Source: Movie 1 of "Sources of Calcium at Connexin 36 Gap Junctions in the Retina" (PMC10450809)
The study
The authors made a transgenic mouse in which the calcium sensor GCaMP3 is fused to the C terminus of Connexin 36 (Cx36), a protein of electrical synapses (gap junctions). They image living retina slices from these mice to study calcium close to gap junctions and where it comes from.

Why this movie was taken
It is an example recording of one Cx36-GCaMP retina slice given a 2 s puff of 1 mM glutamate from a pipette, begun at 4 s; the whole recording lasts 20 s. It is a single greyscale panel showing GCaMP fluorescence, which is brighter when calcium rises; small spots are the kind of signal the authors treat as tagged gap junctions. Glycine and L-AP4 (which suppresses On pathway light responses) were in the solutions. Similar recordings were centred on the inner plexiform layer, but the layers are not labelled here. The microscope is not stated (laser scanning confocal or widefield SRRF; the 20 s length suggests confocal). No clock or scale bar is visible.

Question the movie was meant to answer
Does fluorescence at Cx36-GCaMP spots change around the time of a glutamate puff, and if so where and for how long?

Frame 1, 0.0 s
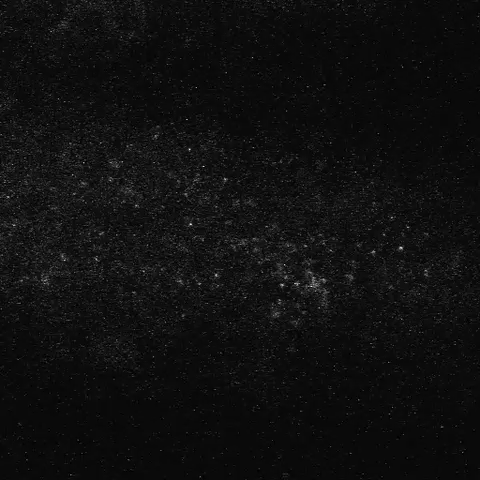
The slice holds retinal neurons joined by Cx36 gap junctions, whose channels pass current and small molecules directly between cells. In the inner plexiform layer, known Cx36 junctions link AII amacrine cells to each other and to On cone bipolar cells. Coupling there is adjustable, but the direction is disputed: one line of work ties NMDA receptor calcium in AII cells to CaMKII, Cx36 phosphorylation and stronger coupling (reviewed in PMC5742114), while paired recordings in mouse slices find that NMDA receptors weaken it (PMC12871922). GCaMP3, fused to Cx36's cytoplasmic tail, should report calcium right beside the channels.

The puff will ask whether glutamate raises that local calcium. It could enter through NMDA or calcium-permeable AMPA receptors, or through voltage-gated channels, and release from stores could amplify it. Glycine is an NMDA receptor co-agonist, so it probably favours that route; L-AP4 quiets On bipolar cells through mGluR6.

The slice is now at its pre-puff baseline. Tagged junctions appear as sparse, faint puncta across a broad band, probably the inner plexiform layer, between darker flanks that may be cell body layers. A denser, brighter cluster stands out near one edge of the band. One frame cannot tell whether it holds more tagged Cx36 or more resting calcium, and the faintest specks may be detector noise, so only spots that persist can be trusted as junctions.

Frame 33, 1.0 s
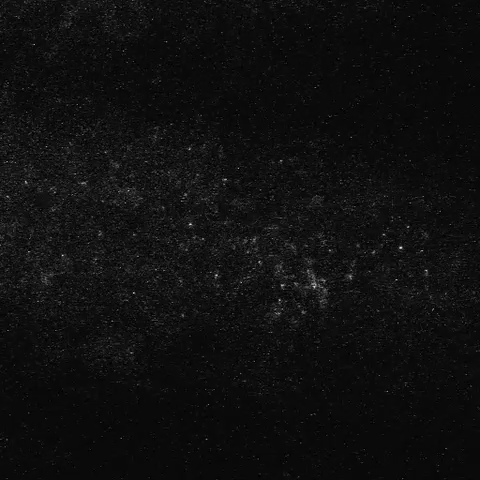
The slice is still at rest, about three seconds before the stated puff onset, and calcium beside the junctions shows no clear rise or fall. Total fluorescence of the band stays within a few per cent. The dense cluster, the diffuse patch at the far end of the band and several isolated puncta keep their places and roughly their brightness, so these are good candidates for real Cx36-GCaMP sites. That steadiness fits junction plaques anchored in the membrane: connexins are known to turn over within hours, not seconds. Many fainter specks have vanished or appeared elsewhere, which is no more than detector flicker and not evidence of spontaneous calcium events.

The dimness is expected if resting calcium is near the usual 0.1 µM, since GCaMP3 binds calcium with an affinity of about 330 nM and steep cooperativity (PMC4630588) and is mostly unbound at that level. The sensor therefore has room to brighten if glutamate brings calcium in.

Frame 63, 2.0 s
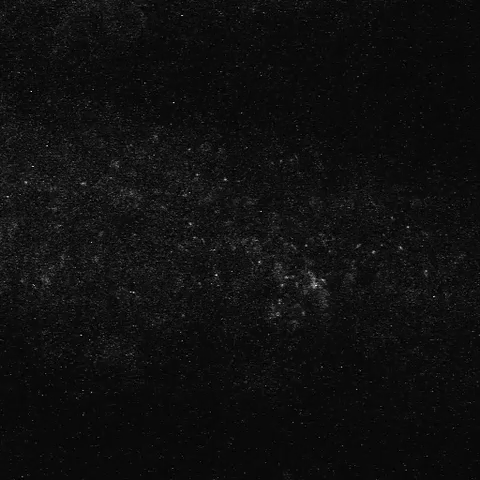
The slice still looks unstimulated, about two seconds before the stated puff onset, and calcium beside the junctions shows no coordinated change. The dense cluster holds its shape and roughly its brightness, several isolated puncta stay in place, and the total signal of the band is the same as in the two earlier pictures, which gives a firm baseline.

Two of the brighter isolated puncta, one mid-band and one beyond the cluster, are now dimmer by about a third while their neighbours are not. A brief local calcium rise ending there is possible, because GCaMP3 releases calcium over hundreds of milliseconds. Photon noise on such small, dim spots explains it just as well, and the picture refreshes only about once a second, so faster transients could be missed.

This uneven wavering sets the standard for the puff: a real glutamate response should exceed it, outlast a single update and involve many sites together. Responses need not be uniform, since junctions probably differ in their distance from calcium entry sites.

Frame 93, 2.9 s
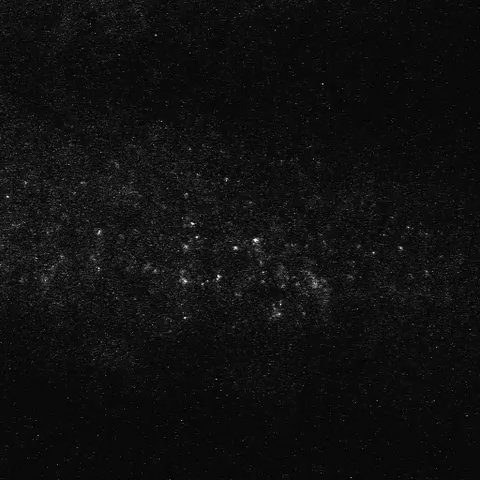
Calcium has very probably risen beside Cx36 junctions along one whole stratum of the band. In the stratum at the dense cluster's depth, fluorescence relative to the other stratum jumps by 36% within one update, and the haze between puncta rises with it. Twelve of 28 puncta already visible there brighten clearly and one dims. The pair nearest the cluster rises about fourfold, as do nearby sites that were barely visible; new plaques could hardly assemble in a second. The other stratum and the cluster's core stay level, so brighter illumination cannot explain it.

The responding tissue is also pushed: puncta on either side of a spot within this stratum move slightly apart. That fits pressure from the pipette, so the puff has probably begun although the label puts it at 4 s. Spontaneous activity would not move tissue.

Glutamate could be admitting calcium through NMDA receptors, calcium-permeable AMPA receptors or depolarization-opened channels. A focus change caused by the push could add brightness, but should hide about as many puncta as it reveals. The tagged Cx36 in the haze may lie outside plaques.

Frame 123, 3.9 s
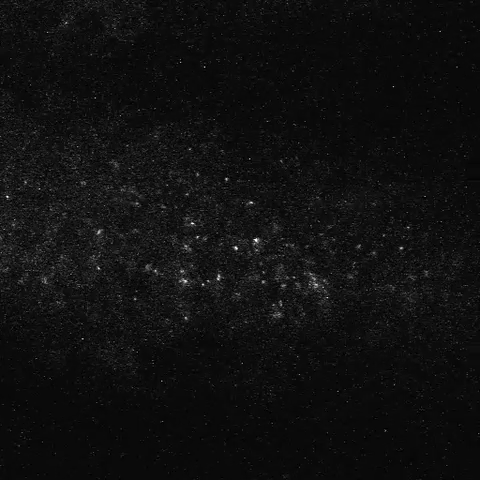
Calcium beside the junctions of the responding stratum stays high. Its fluorescence is 37% above rest relative to the other stratum, the same as one update ago, so almost the whole rise was complete within the first second. GCaMP3 loses its signal at about 1 to 5 per second once calcium falls (PMC4630588), so calcium entry or release is probably continuing, or removal is slow. The rise keeps its sharp border with the other stratum and stops short of the cluster's core, so it does not spread across the band.

Most brightened puncta remain lit, including the strong pair, and a punctum above the pair about doubles. This one may be responding late, perhaps because glutamate reaches it later.

Puncta in this stratum are still displaced away from the same spot, so the push is still on, though by the label the puff is only now due. While tissue is displaced, a focus contribution cannot be ruled out. If the tissue springs back and the brightness stays, displacement alone cannot be the cause.

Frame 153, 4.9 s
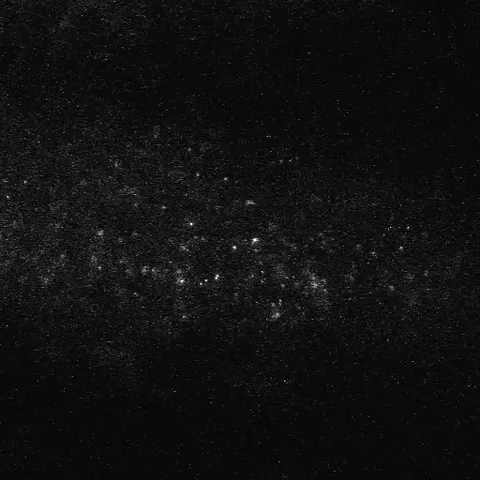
Calcium beside the responding junctions stays raised after the push ends, which favours calcium over movement. The puncta that had been pushed apart have almost returned to their resting places, yet the stratum is still 39% above rest relative to the other stratum, haze included, and no visible punctum there has clearly fallen below rest.

The displacement lasted two updates, about 1.9 s, close to the 2 s puff. The puff therefore probably ran from about 2.9 to 4.8 s on these labels, roughly one picture earlier than stated, and the rise began with it. A lasting shift in depth without a sideways shift remains possible, and only a puff without glutamate would exclude it.

The rise is not uniform. The punctum above the pair and the one at the lower border dim a little, while a ring-like site in the mid-band row sharpens. Junctions probably differ in how much glutamate reaches them, in their receptors and in how much tagged Cx36 they hold. Müller glia should now be taking up the glutamate.

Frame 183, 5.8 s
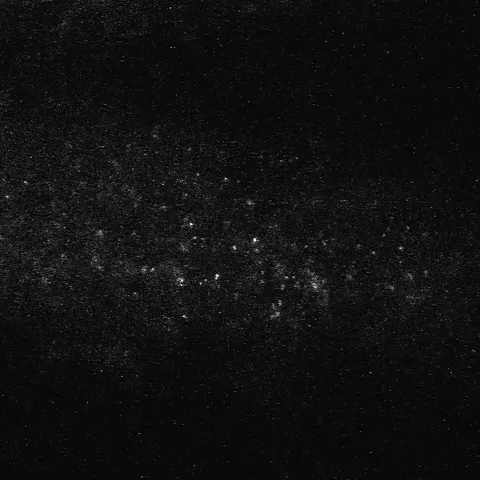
Calcium beside the junctions of the responding stratum is at its highest, 40% above rest relative to the other stratum, about a second after the push ended. In cultured cells carrying NMDA receptors, Cx36-GCaMP junctions likewise peak within the first few seconds of glutamate and then decline gradually (PMC7168262). Glutamate here should already be diluting, so lingering agonist, continued depolarization or stores may be holding calcium up.

The receptor is not identified by this movie. NMDA receptors need depolarization to relieve their magnesium block, which AMPA receptors could supply, and AII cells are also known to carry calcium-permeable AMPA receptors at their rod bipolar inputs (PMC10518213).

Single sites waver on top of the plateau: the pair's partner and a speck in the mid-band row dim, and the lower-border punctum brightens again. Beyond the cluster, one faint site that had shown little at the onset also brightens, possibly a late response outside the main area. The tissue no longer moves noticeably.

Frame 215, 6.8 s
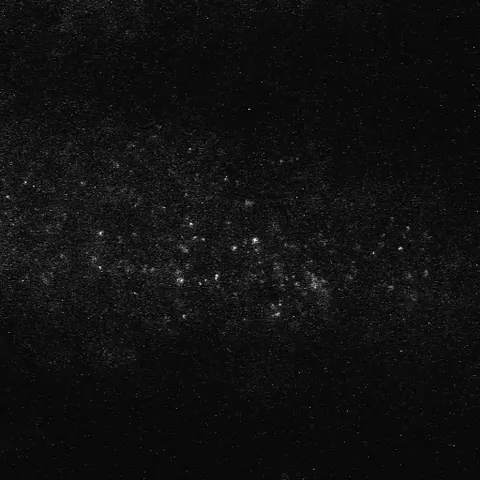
Calcium in the responding stratum holds its plateau two seconds after the push ended, still 40% above rest relative to the other stratum, which stays flat. The edge between the strata has not blurred, so calcium is not passing from one to the other through the tissue, even though open Cx36 channels could in principle let it pass between coupled cells.

A plateau this long needs continuing supply or slow removal, because the sensor itself would fade within about a second. Lingering glutamate, continued depolarization and release from stores are all possible; transporters would be expected to be lowering the glutamate by now.

On the side away from the cluster, one punctum and the spot below it sharpen, and a punctum beyond the cluster brightens, while the ring-like site in the mid-band row fades and the lower-border punctum dims a little. These are single-update changes on sparse photons and do not show separate late responses. The strong punctum nearest the cluster stays bright.

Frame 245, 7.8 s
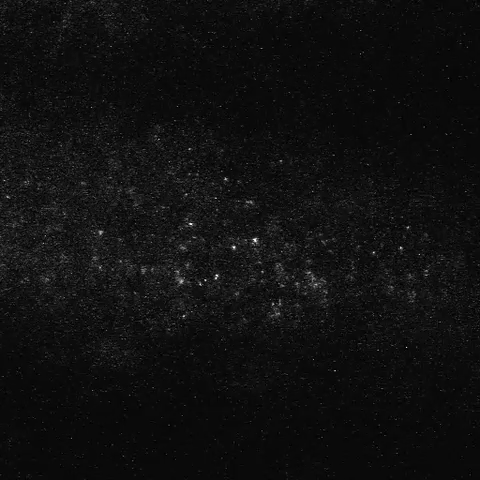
Calcium in the responding stratum may be starting to fall, about three seconds after the push ended. Its fluorescence slips from 40% to 36% above rest relative to the other stratum. A single small step could be noise, but it is the first drop of this size since the rise. Pumps and sodium-calcium exchange would be expected to bring calcium down; in cultured cells, recovery at Cx36-GCaMP junctions depends strongly on that exchange (PMC7168262).

The dense cluster dims as well, although it had hardly taken part in the rise, so its dimming need not mean calcium removal. The bright punctum away from the cluster and the spot below it weaken again, which confirms that their last sharpening was brief. The strong punctum nearest the cluster stays bright and its partner recovers.

Glycine might shape the response: besides aiding NMDA receptors, it can open chloride channels on retinal neurons and oppose depolarization, unless those receptors were blocked. Some puncta look stretched sideways, which may be slight local movement or noise.

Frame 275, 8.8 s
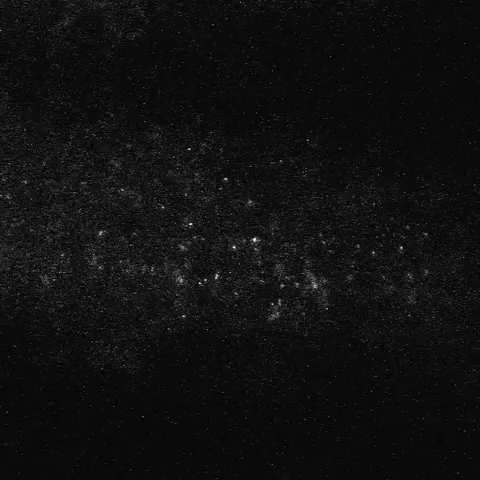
Calcium beside the responding junctions goes on falling slowly. Four seconds after the push ended, the stratum is 34% above rest relative to the other stratum, so about five sixths of the peak rise remains. The sensor would follow a fast calcium drop within about a second, so this slow fall should reflect slow removal or continuing supply rather than the sensor. Stores that took calcium up and now leak it, or glutamate held in the slice, could each do this.

Many junctions rise and fall together within one stratum, which fits a shared drive such as glutamate reaching one group of processes, with depolarization perhaps passed on through the same Cx36 channels. The movie cannot say whether the border marks a sublamina, one cell's arbor or the reach of the puff.

The strong punctum of the pair holds while its partner dims, and the punctum above the pair is compact again. The cluster shows some sharper specks but is hardly brighter overall. The faint site beyond the cluster that brightened late is still lit.

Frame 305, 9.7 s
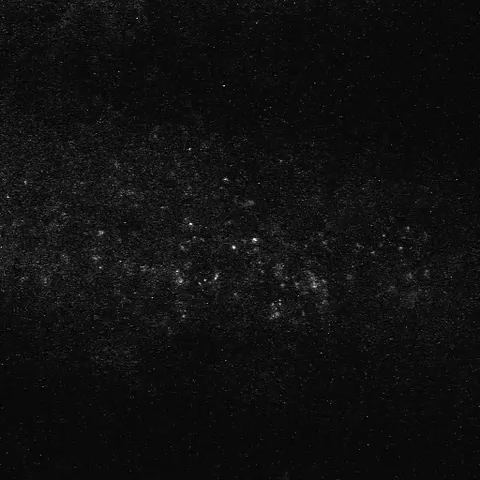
Calcium in the responding stratum keeps easing down, to 32% above rest relative to the other stratum five seconds after the push ended, while the other stratum shows no change. About four fifths of the peak rise remains. A decline confined to the area that rose points to calcium removal there rather than bleaching, which should dim both strata.

The pair's partner sharpens and its strong neighbour holds, while the punctum above the pair fades into a faint streak. Above the general decline these single sites vary from update to update, as expected of so few photons. The dense cluster's lower part shows more separate specks without a change in its total brightness, and some puncta beyond it dim.

Even a modest rise could matter for coupling. CaMKII-driven phosphorylation of Cx36 is thought to build over minutes, so several seconds of raised calcium could start it, but this sensor reports calcium, not channel opening, and NMDA receptor activity has also been found to weaken AII coupling (PMC12871922).

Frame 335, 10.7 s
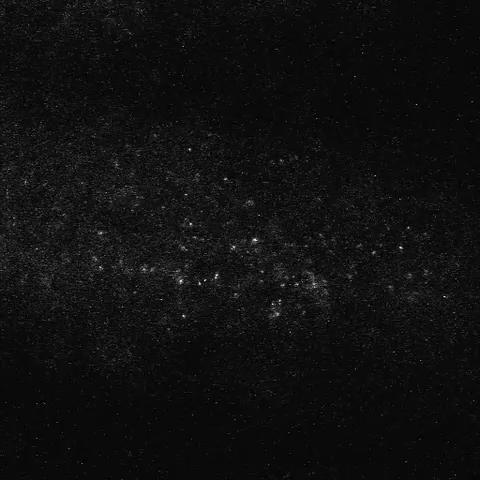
Calcium in the responding stratum remains well above rest six seconds after the push ended, at 31% relative to the other stratum. The puncta there are on average past their brightest, yet nine of the 28 visible before the puff are still clearly above rest and two below it.

The pair's partner dims strongly while the strong punctum beside it loses only about a fifth. Each junction sits in its own calcium balance of entry, buffering and pumping, so neighbours could part in this way. A plaque slipping slightly in and out of focus, or photon noise at a small spot, fits equally well, and one picture per second cannot separate them.

The lower-border punctum sharpens while the cluster's core, which did not join the rise, dims a little. That difference shows that not all dimming here is recovery from glutamate. The smeared punctum above the pair is more compact again, which favours small movement or noise over a lasting change in the plaque.

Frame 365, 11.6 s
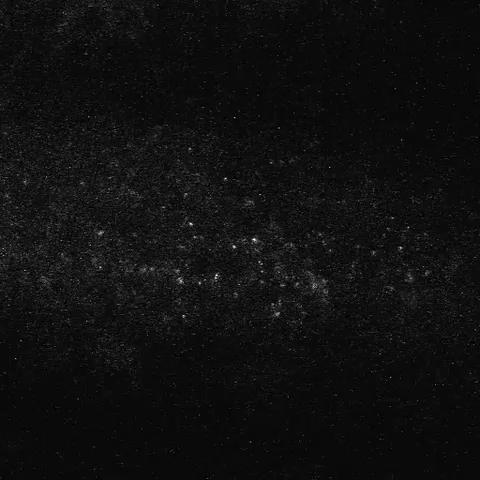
Calcium in the responding stratum has changed little since the last update, staying 31% above rest relative to the other stratum seven seconds after the push ended. The fall is therefore gradual and slower than the sensor's own decay, so calcium itself probably lingers.

The pair's partner partly recovers, so its last dimming was not loss of the plaque; renewed local calcium or a return to focus could each restore it. Between the pair and the cluster, a short line of small puncta is now distinct where little showed a second ago. Such a line could be several junctions along one process, lit by calcium entering that branch. One slightly tilting process would look the same, and these sites need to persist before they count as a response.

The upper mid-band punctum brightens while the lower-border punctum and part of the mid-band row dim. No brightening passes from one site to the next, so there is no sign of calcium travelling through the coupled cells.

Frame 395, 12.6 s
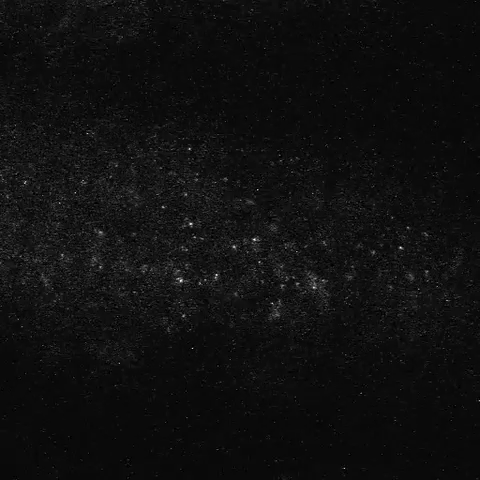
Calcium in the responding stratum stays raised, at 31% above rest relative to the other stratum, almost eight seconds after the push ended. Roughly three quarters of the peak rise is left, so calcium near these junctions has been high for some ten seconds.

The short line of puncta between the pair and the cluster has largely faded, so it fails the persistence test and gives little support to calcium entering one branch. Both members of the pair dim further, while the brightest punctum of the mid-band row recovers. The pair may be clearing calcium sooner than its neighbours, since it dims from a much larger rise, but single updates are too noisy to settle this.

The punctum above the pair is a sideways streak again; this repeated switching favours small local movement or noise over plaque remodelling.

Cx36's tail is known to bind calmodulin and CaMKII, so a rise lasting this long beside the channels is well placed to act on them, though the movie does not show whether coupling changes.

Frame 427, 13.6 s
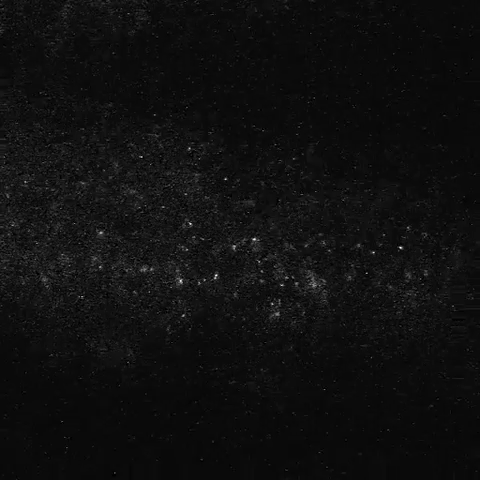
Calcium in the responding stratum is still 29% above rest relative to the other stratum, almost nine seconds after the push ended, with about three quarters of the peak rise remaining. Plaques simply rich in tagged Cx36 would have been bright before the puff as well, and most of these were not, so a lasting calcium rise explains them better. A lasting shift in depth under the puff could still contribute.

Transporters have probably removed most of the glutamate, so calcium held this high would need continued entry, store release or slow removal. Blocking NMDA or AMPA receptors, and a calcium-insensitive tag on the same plaques, would help separate these.

The strong punctum of the pair is steady, the row punctum nearest the cluster brightens slightly, and a small group farther from the cluster becomes distinct, while the brightest row punctum and an upper mid-band one dim. These changes are within the flicker of single sites. The punctum above the pair stays smeared and grows fainter.

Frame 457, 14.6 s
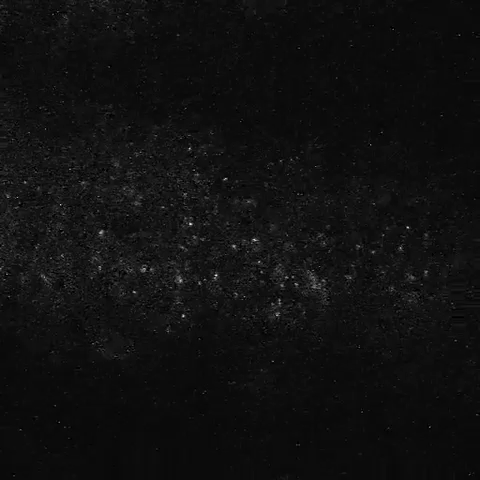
Calcium in the responding stratum falls further, to 26% above rest relative to the other stratum, nearly ten seconds after the push ended. About two thirds of the peak rise remains. Both members of the pair dim, as does the brightest punctum of the mid-band row, all of them sites that rose strongly. That is what clearance of calcium would produce, and it needs no new trigger.

Other sites do not follow: the lower-border punctum and one on the row's far side sharpen, and beyond the cluster one punctum fades as another nearby brightens. Junctions may differ in their pumps, exchangers and nearby stores, but single-update changes of this size also come from noise.

The haze now weakens in both strata, including the one that never rose. Heavier image compression, which smooths away faint light, explains that better than a general calcium fall, so from here the comparison between strata is more trustworthy than either brightness alone.

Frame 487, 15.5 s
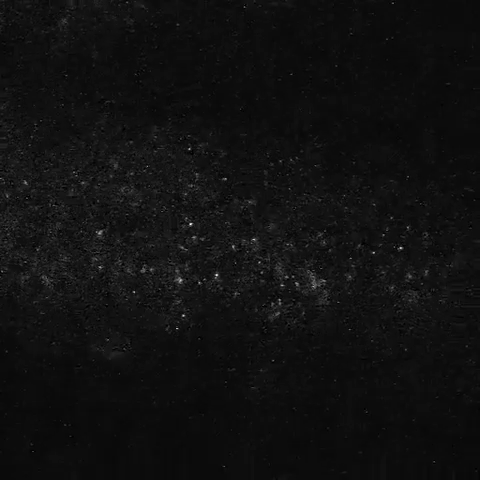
Calcium in the responding stratum goes on declining slowly, to 24% above rest relative to the other stratum. The pair dims for a second update running, its partner down to little more than its resting brightness, so these two junctions are probably nearing the end of their response. They rose the most and are recovering ahead of the stratum as a whole, perhaps because pumps and sodium-calcium exchangers lie close by.

The punctum above the pair and the ring-like site in the mid-band row also weaken or stay low. The upper mid-band punctum and the row punctum nearest the cluster stay bright, so recovery is not uniform, and bleaching alone cannot explain it. Smoothing by compression dims small spots too, but would not single out the pair.

A new speck beside the lower-border punctum is probably noise or a dim plaque coming into focus, since Cx36 delivery could hardly build one so fast.

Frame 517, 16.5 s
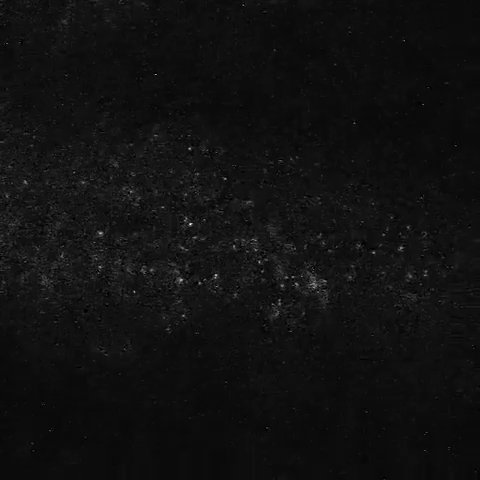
Calcium beside the strong pair has probably returned to rest: its main punctum is now no brighter than before the puff, about twelve seconds after the push ended. The plaque itself need not be lost, since calcium-free GCaMP3 is dim and a grainy patch was all that showed at rest.

The stratum as a whole is still 23% above rest relative to the other stratum, so its junctions do not all recover at one rate. The upper mid-band punctum stays bright and the one away from the cluster remains well above its resting level.

The row punctum nearest the cluster dims to its resting brightness and breaks into a short vertical streak, and the lower-border punctum nearly disappears. Calcium removal could dim them but would not change a plaque's outline, so slight movement, noise or compression shares in this. The cluster's core gains a little. The new speck beside the lower-border punctum is gone after one update, too brief for an anchored plaque.

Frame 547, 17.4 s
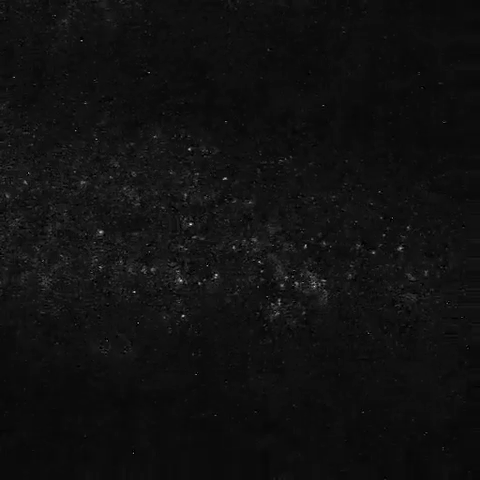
Calcium in the responding stratum falls to 19% above rest relative to the other stratum, about half of the peak rise, some twelve seconds after the push ended. Recovery at these junctions is thus much slower than the rise, which took one update at most. Such slow decay would fit calcium leaking back from stores or mitochondria, or slow extrusion, but the movie does not report which.

The pair does not recover and stays at its resting level as a faint, grainy patch, so its return to rest is now seen in two updates. The lower-border punctum, nearly lost a second ago, is compact and bright again; its plaque had not been removed, and noise or focus explains such quick cycling better than a new response. An upper-band punctum also sharpens, in the stratum that never rose.

Compression again weakens the haze, so the exact size of what remains is uncertain, although compact puncta in both strata still stand out.

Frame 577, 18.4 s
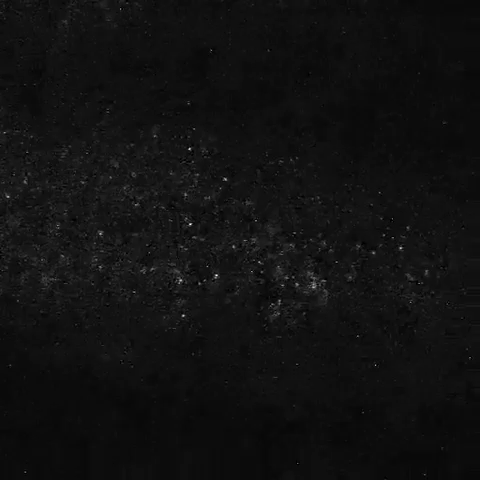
Calcium in the responding stratum eases to 16% above rest relative to the other stratum, more than thirteen seconds after the push ended. The remaining difference is small enough that compression, which has smoothed most of the haze, limits how far it can be trusted. GCaMP3 binds calcium cooperatively (PMC4630588), so a small remaining rise adds little light and the stratum may look at rest before calcium is.

The pair stays at its resting level. The row punctum nearest the cluster is compact again, so its earlier streak was not lasting plaque break-up, while the punctum away from the cluster and several small row puncta dim. The upper mid-band and lower-border puncta stay lit.

The cluster's core gains a little as the group below it fades. The group below had brightened with the stratum and is now back near rest, whereas the core never joined the rise. Repeated puffs with unprocessed intensity measured site by site would show how complete the recovery is.

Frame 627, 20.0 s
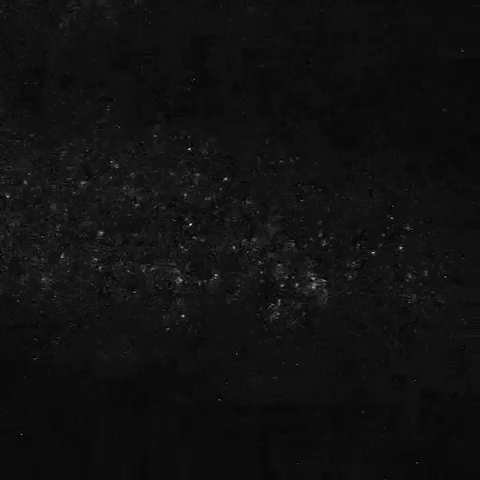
Calcium in the responding stratum is close to rest as the recording ends, about fourteen seconds after the push ended: at most 15% above its starting level relative to the other stratum, and no longer higher in its own brightness. The pair is at rest. The lower-border punctum and the one away from the cluster keep part of their brightening, while the row punctum nearest the cluster falls to its pre-puff level. A few upper-band puncta and one beyond the cluster sharpen, within the usual flicker.

Across the movie, junctions and haze in one stratum brightened together within one update, just as the tissue was pushed, peaked over the next few seconds and declined for the rest of the recording, while the other stratum did not rise. This is best read as a glutamate-driven calcium rise. The push lasted about as long as the puff, and the brightness long outlived the movement. A vehicle puff would be needed to exclude a lasting shift in depth, and the movie does not identify the receptor, the cells or any effect on coupling.

